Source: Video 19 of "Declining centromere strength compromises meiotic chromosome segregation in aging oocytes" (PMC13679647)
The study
The authors compare mouse oocytes from young and reproductively older females, and manipulate the centromere proteins CENP-A and CENP-C, to study how chromosomes behave during meiosis.

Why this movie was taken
It belongs to a set of three conditions: young oocytes with mNeonGreen alone, aged oocytes with mNeonGreen alone, and aged oocytes with mNeonGreen-CENP-C. This is the third: one live oocyte from an aged C57BL/6 female (10 to 11 months), injected with mRNA while arrested in prophase I, then released from arrest. Chromosomes are labelled with H2B-mScarlet (magenta), the only channel named in the frames; the mNeonGreen-CENP-C signal does not appear to be shown, and microtubules are not labelled. Single panel. Confocal z-stacks (about 70 µm deep) were taken every 6 min, starting at germinal vesicle breakdown (GVBD); whether frames are projections is not stated for this movie. The printed clock runs from 0.0 to 14.9 h. Scale bar 10 µm.

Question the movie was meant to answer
How do the chromosomes of an aged oocyte given extra CENP-C move and arrange themselves during the meiotic division, and when?

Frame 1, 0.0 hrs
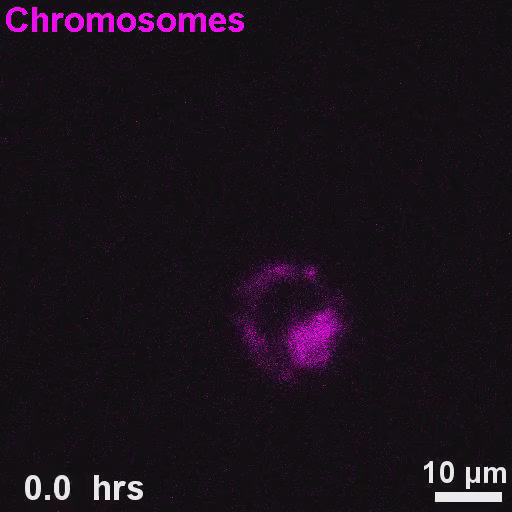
The system is a mouse oocyte starting meiosis I after months of prophase I arrest. It carries 20 bivalents, each a pair of homologous chromosomes held together by crossovers and by cohesin along the arms. In mouse oocytes generally, Cdk1 activation breaks down the nucleus (germinal vesicle), the chromosomes condense, and a spindle without centrosomes slowly assembles around them. At each centromere, CENP-A nucleosomes recruit CENP-C, which helps build the kinetochore that grips microtubules. Bivalents then align, the spindle moves to the cortex, and separase cuts arm cohesin so that homologs part and one set leaves in a polar body. Cohesin declines with age, and centromere proteins may too; this oocyte, from an aged female, tests whether extra CENP-C changes chromosome behaviour. With only H2B-mScarlet shown, spindle and kinetochore states must be inferred.

The oocyte is now at GVBD, and its chromatin still keeps its nuclear layout. Most is gathered in a dense mass about 8 µm across, while fainter patches curve around a chromatin-free space that is probably the nucleolus or its remnant. The whole arrangement spans roughly 17 µm. Individual bivalents cannot be resolved, so condensation is probably incomplete, and nothing yet resembles spindle-driven alignment.

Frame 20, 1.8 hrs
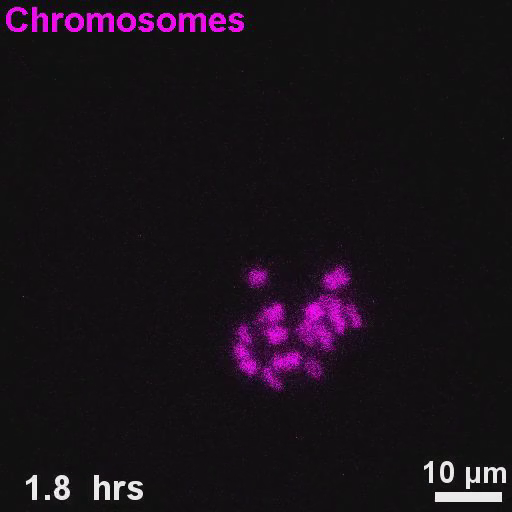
The bivalents have finished condensing into separate bodies, were spread apart, and are now starting to be drawn together, as expected of prometaphase beginning. The chromatin kept its nuclear layout for the first 0.2 h, then compact bodies appeared from 0.3 h, while the dense mass broke up last, between about 0.5 and 0.9 h. This probably reflects condensin and Cdk1 activity, and fits the earlier view that condensation was incomplete at GVBD.

The bivalents reached their widest scatter, about 24 µm, by 0.7 h and held it until 1.2 h. By 1.8 h they span about 21 µm, most lying in a dense group and a looser curved one, with two bodies still apart. In mouse oocytes generally, a growing microtubule ball pushes bivalents outward, then they slide into a belt around the early spindle, largely through forces on their arms before stable kinetochore attachment. The curved arrangement may be an early belt, but no plate exists yet and microtubules are unseen, so the CENP-C effect cannot be judged.

Unbound H2B-mScarlet now faintly outlines the oocyte, roughly 75 µm across, with the bivalents off-centre but still about 22 µm from the nearest visible cortex.

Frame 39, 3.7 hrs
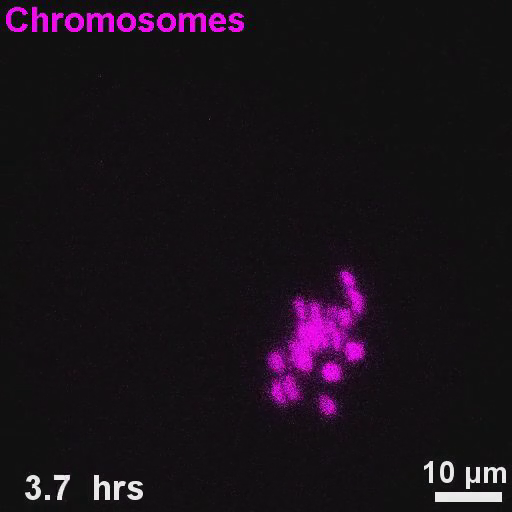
The bivalents are still in prometaphase: they gather into a belt-like band but do not yet hold a tight plate. By 2.1 h the scattered bodies had drawn into a band about 20 µm long and 6 to 8 µm thick, fast enough to suggest forces from a growing spindle and supporting the earlier guess of an early belt. The band then loosened and bent into an arch, and by 3.4 h it was again narrow but turned by roughly 35 to 40 degrees. The oocyte's slightly egg-shaped outline did not turn with it, so the unseen spindle probably reoriented inside the cell.

By 3.7 h a dense core is flanked by several separate bivalents, and the group spans about 22 by 14 µm. Either those bivalents have not congressed, or a ring-shaped belt is tilting into view. At least one body stayed off the band from 3.0 h. In mouse oocytes, stable kinetochore attachments build over hours, so loose alignment now does not by itself indicate an age defect or a CENP-C effect. Homologs have not separated, and the group's centre stays about 22 µm from the nearest visible cortex, so migration has not clearly begun.

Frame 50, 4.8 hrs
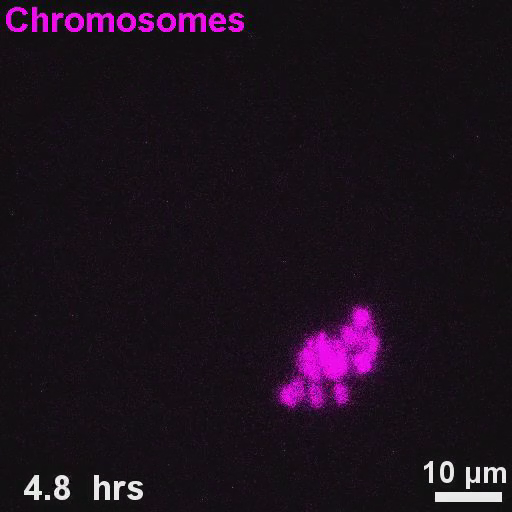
The oocyte is still in prometaphase, and its bivalents draw into a near-plate that does not last. Between 3.7 and 4.3 h the flanking bivalents merge into an oblique band about 20 µm long and 7 µm thick. One straggler touches the band at 4.4 h, lies clear of it again at 4.5 h and touches once more at 4.6 h. It has therefore not congressed stably; its kinetochores may be gaining and losing microtubules, or the belt may be rocking in and out of view around it.

By 4.6 h the band loosens, and by 4.8 h a dense core is flanked by a row of three bodies on one side and a looser group at one end, spanning about 19 by 11 µm. Because several bivalents left the band together, and the group was also narrow at 3.4 h and broad at 3.7 h, a ring-shaped belt rocking with the spindle seems likelier than each losing attachment, though unstable attachments remain possible. The group also moved about 3.5 µm toward the nearer cortex while the oocyte's outline stayed still, so the spindle may have begun its slow migration. Homologs show no anaphase separation.

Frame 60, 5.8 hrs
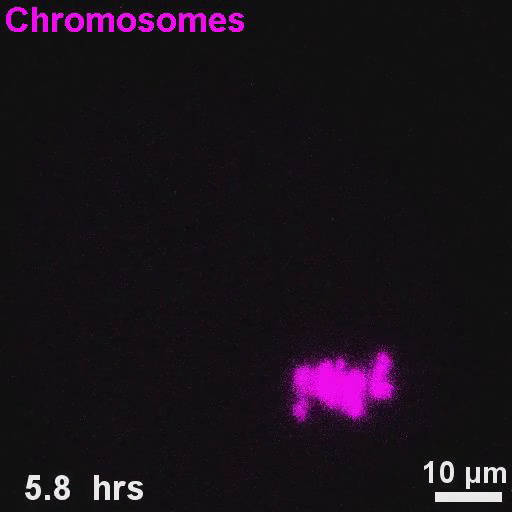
The bivalents are still in prometaphase, but they now hold together as a shorter, more coherent band. The row of three flanking bodies rejoins the core by about 5.1 h, and the looser group at the other end is absorbed by 5.5 h. The band, about 15 by 8 µm, also swings by roughly 35 degrees while the egg-shaped outline of the oocyte stays put, so the unseen spindle is probably turning within the cell.

At 5.5 to 5.6 h several elongated bodies lie side by side across the band. This could mean that bivalents are starting to be stretched along the spindle axis as homologous kinetochores gain attachments to opposite poles, but kinetochores would be needed to show it.

The order is incomplete: by 5.8 h a small group at one end is split from the core by a narrow gap, and another body projects at the opposite end. These could be unstable attachments or a tilted belt. The group shifts about 4 µm further and its centre now lies about 15 µm from the nearest visible cortex, down from about 22 µm at 3.8 h. The spindle is therefore probably migrating toward the surface, which prepares an unequal division. Homologs have not separated into two sets.

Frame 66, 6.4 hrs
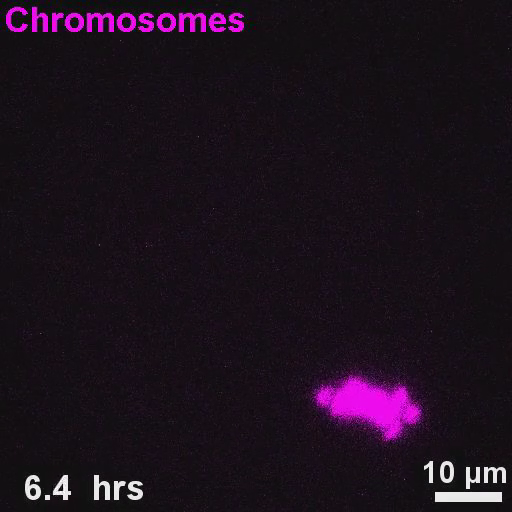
The oocyte remains in late prometaphase, and its bivalents pack into a more continuous band, still without a clean metaphase plate. The body projecting at one end folds into the core by 6.0 h. The small group at the other end rejoins, shows a cleft again at 6.1 h, and is connected by 6.3 h. This back-and-forth fits bivalents still adjusting their microtubule attachments, or a belt rocking in and out of view.

Between 6.1 and 6.4 h the band turns by roughly 15 degrees and its core narrows from about 8 to 7 µm, with one body protruding at one end and a few at the other. The whole group turns and shifts by about 5 µm while the oocyte's outline stays still, so the unseen spindle is moving inside the cell rather than drifting with it. Its centre stays about 15 µm from the nearest visible cortex, so it slides beneath the surface more than it closes on it, although part of the cortex lies outside the field. Homologs have not separated into two sets.

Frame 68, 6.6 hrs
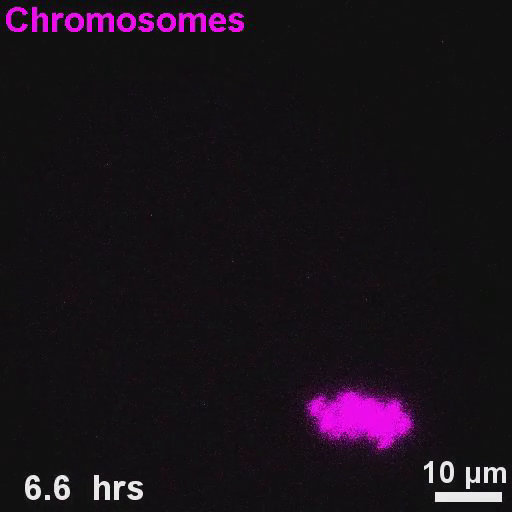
The bivalents are in late prometaphase or a loose metaphase I, and the ones at the margins are packing more closely into the band. The separate body at one end merges with its neighbours by 6.5 h and stays merged at 6.6 h. At the other end, the protruding body keeps its place but now joins the core more broadly. One bivalent still juts from a flank, so the plate is not clean.

The band keeps its length of about 16 µm and its core stays about 7 µm thick, so the tidying is at the margins and not a general compaction. Without kinetochores, it cannot be read as stretching by opposite poles. The whole group also moves about 2.5 µm in 0.2 h inside a still cell outline, which again points to movement of the spindle and not of the oocyte. No gap opens across the band, so homologs have not begun to separate.

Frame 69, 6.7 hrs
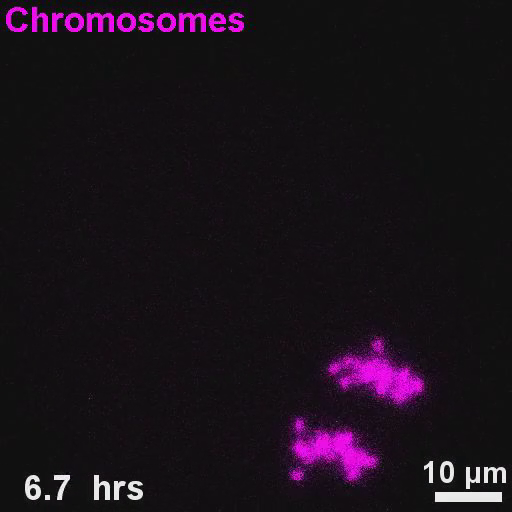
The oocyte has entered anaphase I: the single band has split into two chromatin sets, so homologs have been pulled toward opposite spindle poles. Separase has probably cut arm cohesin after APC/C activation. The sets' centres are already about 13 µm apart, and their midpoint lies near the old band. Each set thus moved roughly 6 to 7 µm in one 6 min interval, as expected if opposing spindle forces pulled them apart. Both sets lie at similar depths beneath the cortex, so the spindle axis runs roughly along the surface and neither set is yet marked as the one to be discarded.

No chromatin bridge crosses the gap, but segregation is uneven. One small body lies ahead of one set on its poleward side; the other set has one body on its inner side, possibly lagging, and another set apart on its outer side. These could be whole chromosomes or prematurely separated chromatids, which H2B alone cannot distinguish. Polar body formation cannot yet be seen.

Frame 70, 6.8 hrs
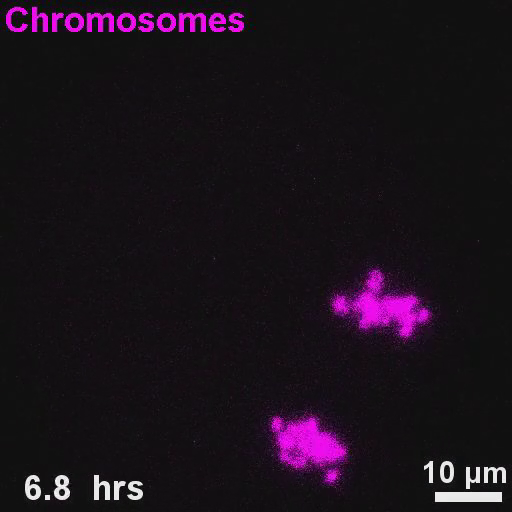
The oocyte carries anaphase I further, and its two homolog sets now lie about 23 µm apart, up from 13 µm six minutes earlier. Kinetochore fibres shortening toward the poles and elongation of the spindle probably both contribute, but H2B alone cannot divide the credit. The motion is lopsided: one set travels about 10 µm, the other about 4 µm. The oocyte changes shape at the same moment, its outline rounding and shifting by roughly 3 to 5 µm toward the side the faster set heads for, so much of the lopsidedness probably belongs to the cell and not to the spindle. Both sets still lie close beneath the surface, with the spindle axis running along it.

The possibly lagging body has now drawn up against its set, and the gap holds no bridge or stranded chromosome, so it was at most a brief laggard. The slower set has compacted slightly, to about 11 to 12 µm wide, while the faster one stays ragged at about 15 µm, with bodies projecting poleward and at both ends. A small body remains outside the slower set, though it may not be the same one as before. Equal chromosome numbers are unproven, and no polar body is visible.

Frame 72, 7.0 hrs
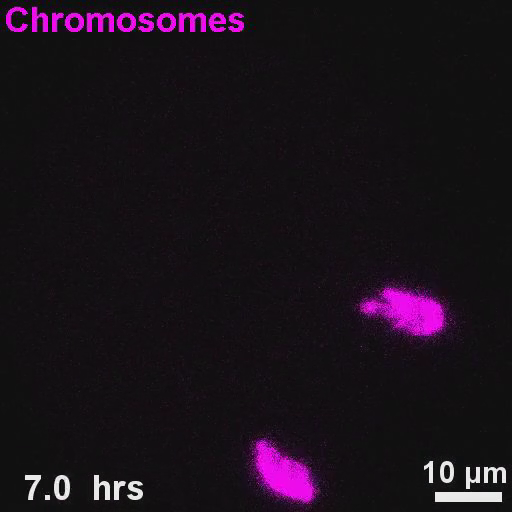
The oocyte moves into late anaphase I: its homolog sets still separate, but more slowly, while each packs together. Their centres go from about 23 to 28 µm by 6.9 h, then to about 31 µm at 7.0 h. Spindle elongation probably now drives much of this, with chromosomes already near the poles.

Both sets reach the very edge of the oocyte, which appears to bulge slightly over each, while the surface between them draws inward by about 10 µm from 6.7 h. This is probably the cleavage furrow or a notch between two cortical swellings, as expected if chromatin at both spindle ends attracts actomyosin while the midzone directs contraction. In fertilised mouse eggs at anaphase II, these opposed forces act on a spindle lying along the cortex until the balance breaks [PMC8448345]; whether meiosis I spindles also start in this position has been disputed [PMC6168559].

The outlying body of one set touches it by 6.9 h and is absorbed by 7.0 h, leaving a smooth bar. The ragged set draws in its poleward body; one body at its end stays joined by a narrow neck. The outliers thus rejoined their sets, and the gap holds no visible laggard, though chromosome counts remain unknown.

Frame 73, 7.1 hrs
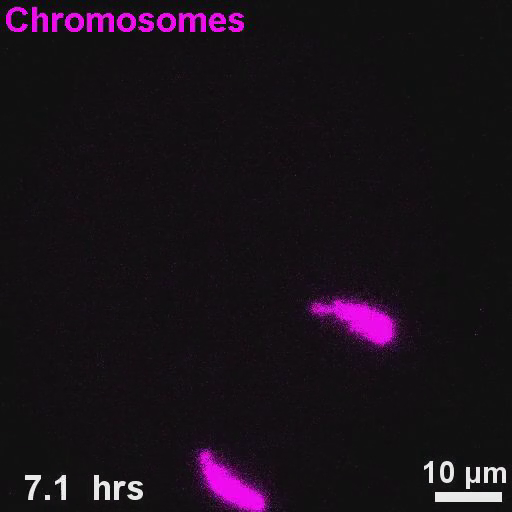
The homolog sets have stopped moving apart: their centres stay about 31 µm apart, so chromosome separation has probably reached its limit and the oocyte is nearing the end of anaphase I. Both sets instead travel together by about 7 to 8 µm in the same direction, with their connecting axis nearly unchanged, while the outline of the oocyte stays in place. The spindle is therefore moving inside the cell. One set leaves the surface, where the slight bulge over it flattens, and its partner slides along the cortex. The balance between the two spindle ends seems to be breaking, so that only one will be expelled.

Each set also becomes thinner, from roughly 6 to 5 µm, as expected if chromosomes gather at the poles, although a tilt could add to this. The partner set bows poleward, its ends trailing toward the midzone. In the other set, the end body remains joined by its narrow neck, so it moves with its set rather than lagging. The gap stays free of visible chromatin.

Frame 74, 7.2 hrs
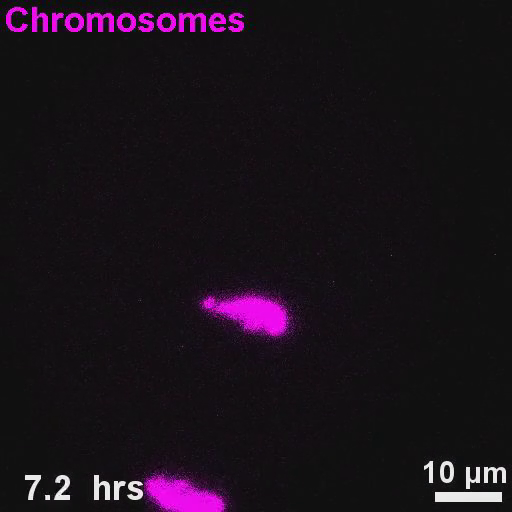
One homolog set is being drawn deep into the oocyte while its partner stays at the surface, so the anaphase spindle is swinging from lying along the cortex toward pointing out of the cell. The inward set moves about 16 µm in 6 min and the partner about 7 µm, turning the axis between them by nearly 20 degrees. The oocyte's outline meanwhile shifts only about 1 µm and becomes round, which rules out simple drift of the cell. The partner set now sits at or beyond the edge of the outline and partly off the field, as expected if it is entering the first polar body. In mouse eggs at anaphase II, furrow contraction and cortical attraction together drive such a swing [PMC8448345]; the same cause is likely but unproven here.

The sets keep roughly their late anaphase spacing, about 29 to 30 µm, so they are no longer segregating. The inward set is now more tapered, and its end body forms a small knob about 2 µm across, still touching the tip. It keeps up with its set, so it is not lagging, but H2B cannot show whether it is a whole chromosome or a chromatid. The visible part of the gap remains free of chromatin.

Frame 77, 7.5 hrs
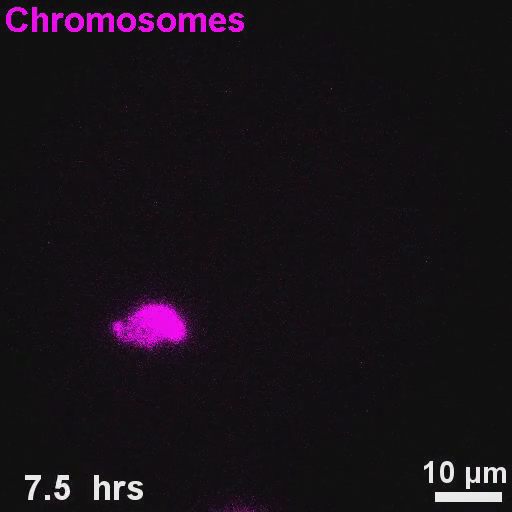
The oocyte has probably passed from late anaphase into telophase I, with one homolog set kept inside and the other being expelled. The inner set makes most of its move, about 12 µm, by 7.3 h and then almost stops, while the partner shows only its rim at the edge of the field. The pair turns by roughly 45 degrees, passing through the position in which its axis points straight out of the cell. Between 7.1 and 7.5 h the inner set crosses about 30 µm of cytoplasm while the nearly round outline shifts by only 1 to 2 µm and the partner stays at the same part of the rim. The spindle has therefore pivoted about its polar body end, and the cell as a whole has not turned. The sets seem to stay about 30 µm apart.

The inner set rounds up, shortening from about 13 to 11 µm and thickening from 6 to 7 µm, through chromosome clustering or a tilted view. Its end body separates by a gap of about 1 µm at 7.3 h, then closes up by 7.5 h. It is therefore only loosely associated, yet stays with its set. Whether it is a chromosome or chromatid remains unknown.

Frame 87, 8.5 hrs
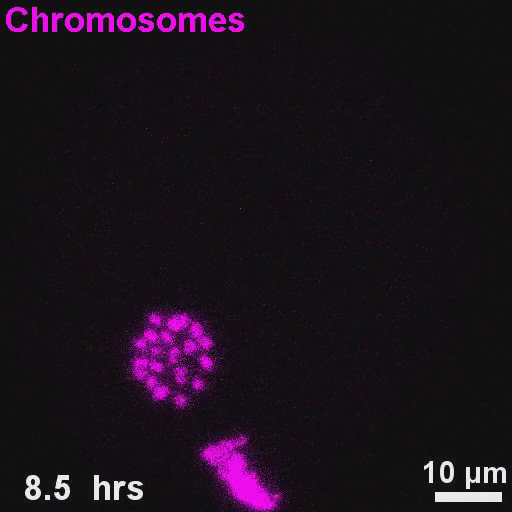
The oocyte is moving from telophase I into meiosis II, without its chromosomes decondensing into a nucleus. In mouse oocytes generally, Cdk1 activity rises again at once, and sister chromatids stay joined by protected pericentromeric cohesin. In young mouse eggs a short interkinesis with partial decondensation ends about 80 min after anaphase I begins, and the chromosomes then individualise [PMC6680117].

The retained set follows that timing. It loosens from one side from 7.6 h, while the other side stays a dense arc until about 8.0 h. By 8.2 h it is a hollow ring of compact bodies, and by 8.5 h an evenly filled disc about 12 by 13 µm. A new spindle is probably arranging them, seen nearly end-on as a plate, although a rounded prometaphase group could look the same. I count roughly 18 to 19 bodies, two of them large enough to be pairs: near the 20 expected, but not proof of correct ploidy.

The partner set returns to the field and stays clumped, fraying only at one end. It lies at or just beyond the rim of the oocyte's round outline, so it is probably in the polar body. Centre spacing falls from about 29 to 21 µm, through spindle disassembly, polar body movement or tilt.

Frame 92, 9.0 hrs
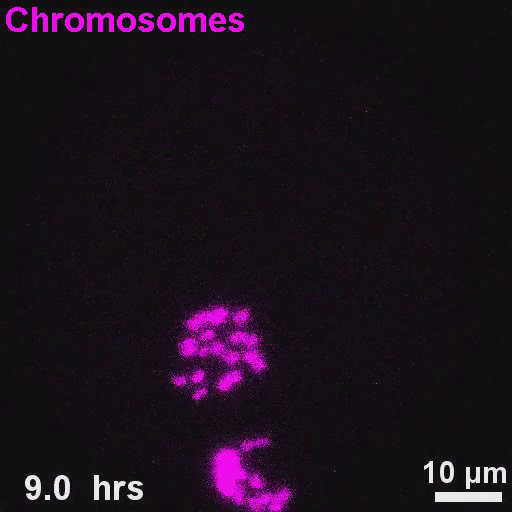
The oocyte's retained chromosomes are still being rearranged at the start of meiosis II rather than resting on a settled plate. They keep their even, disc-like spacing until about 8.8 h, with roughly 17 to 19 bodies visible. By 9.0 h several have merged into clusters, and three small bodies trail behind a gap as the group shifts about 7 µm within a still cell outline, mostly in the last 0.2 h. The whole group moves while its members change places, so a new spindle is probably forming and turning. In a control oocyte from the same study with labelled microtubules, the chromosomes lie around a round early spindle at this stage, so a three-dimensional prometaphase II group about 14 µm across is likelier here than a flat plate. The trio may be unaligned chromosomes or just a change of view.

The partner set hardly moves, and spacing stays near 19 to 20 µm. It bends into a C, with a thin arm at one end and clumps loosening at the other. Its chromatin is thus also unpacking from its anaphase mass while it sits at the rim of the oocyte, consistent with a polar body, though no membrane is visible.

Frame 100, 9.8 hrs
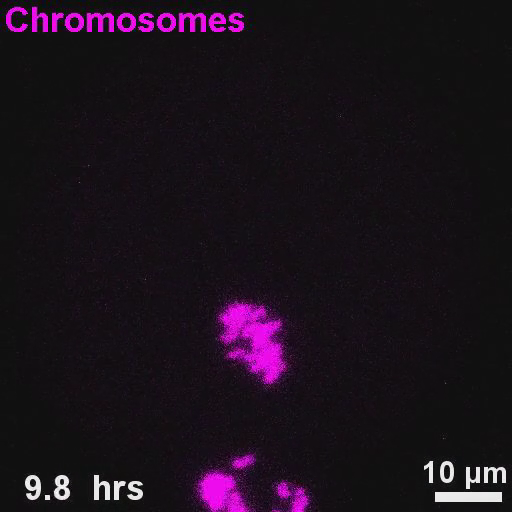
The oocyte's retained chromosomes have gathered into a metaphase II-like band, now about 3.1 h after anaphase I began. The trailing trio closes in between 9.1 and 9.3 h, a body projecting on the far flank rejoins soon after, and by 9.5 h the group is an oblique band about 12 by 6 µm. Real congression as a new spindle turns bipolar probably contributes, as in a control oocyte with labelled microtubules, where the round group becomes a plate within about 0.2 to 0.4 h. Because the group keeps most of its length while narrowing in one direction, a disc turning edge-on may add to this.

By 9.7 h the band steepens by about 20 degrees and several chromosomes project from one flank, widening it to about 8 µm. They are still there at 9.8 h, so alignment is not tight; tilt or unstable attachments could explain this. Sister chromatids have not separated into two sets.

The partner set, probably in the polar body, keeps breaking up: its thin arm has been a detached body beside the dense clump since about 9.2 h.

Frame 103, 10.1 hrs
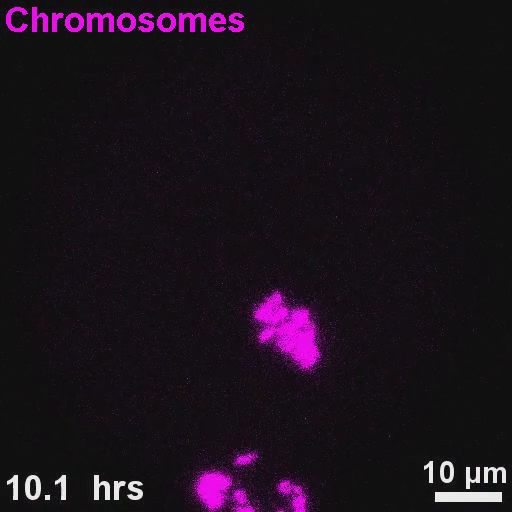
The oocyte's retained chromosomes remain in a loose metaphase II-like arrangement, while the group as a whole is carried away from the partner set. It moves about 5 µm at a steady rate of nearly 2 µm per 6 min, while the partner's dense clump shifts less than 1 µm. This argues against simple drift of the whole sample: the new spindle is probably moving within the oocyte, or the oocyte is turning beside its polar body.

The chromosomes also keep changing places. A chromatin-poor centre opens by 10.0 h, making the group look ring-like, then largely fills by 10.1 h, leaving a cleft beside one cluster and a small body on the flank. A rocking belt or chromosomes adjusting their attachments could explain this. The group stays about 13 by 7 to 8 µm, and sister chromatids have not parted into two sets.

The partner set loosens further, as another piece comes away from its dense clump.

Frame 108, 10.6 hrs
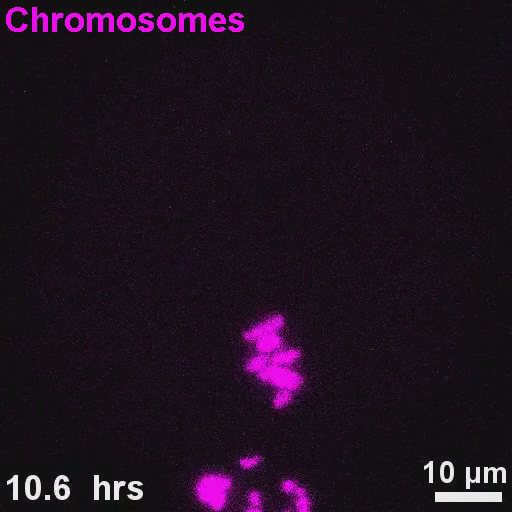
The oocyte still holds its retained chromosomes in a loose metaphase II-like band, which now turns and moves back toward the partner set. The band barely moves until about 10.3 h, then shifts by roughly 1.5 µm per 6 min while it rotates by about 20 to 25 degrees. The partner's clump stays nearly still, so centre spacing drops from about 26 to 21 µm. The movement away seen at 10.1 h was therefore not lasting migration; the unseen spindle, or the oocyte beside its probable polar body, is more likely rocking.

By 10.5 h several elongated bodies lie roughly parallel across the band, as expected if sister pairs are being pulled toward opposite poles, although kinetochores would be needed to show it. The band lengthens slightly to about 14 µm, with clefts between clusters and one body almost detached at one end, so packing is still uneven. These clefts divide the band along its length, not into two poleward sets, so sister separation has not begun.

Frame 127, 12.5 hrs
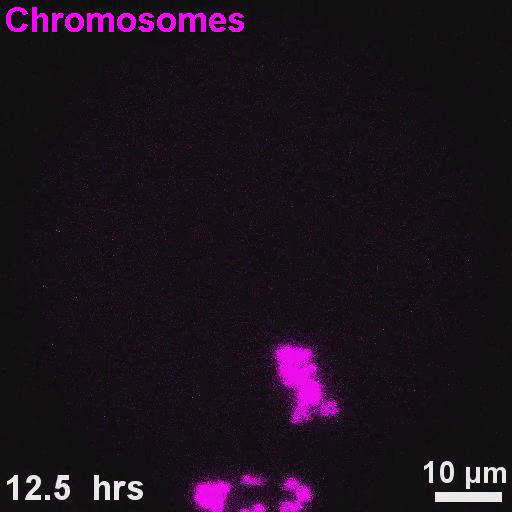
The oocyte is probably settling into metaphase II arrest, with its chromosomes held in one band and sister chromatids not parting into two sets. In unfertilised mouse oocytes generally, Emi2 blocks APC/C, so the cohesin between sisters is not cut. The clefts seen at 10.6 h largely close by 11.2 h, and the band narrows from about 7 to 6 µm, so packing improves.

Alignment is still not tight. At 10.8 h one small body lies free of the band beside a flank, across a narrow gap, and is back against it by 10.9 h. A body juts from one flank at 11.2 h, others project from the opposite flank at 11.5 and 12.2 h, and by 12.5 h the end nearest the partner set forks, with a small body about 2 µm across barely attached. Adjusting attachments or a rocking plate could explain this, and H2B cannot tell a chromosome from a chromatid. In young mouse eggs, too, more than a fifth of metaphase II attachments are merotelic or lateral [PMC6680117], so untidiness alone does not mark ageing.

The band stays almost in place until about 11.9 h, then shifts roughly 4 to 5 µm; about 1 µm of this is shared by the whole oocyte and the partner set, and the rest is probably movement of the spindle. The partner's pieces stay compact and scattered around an open centre.

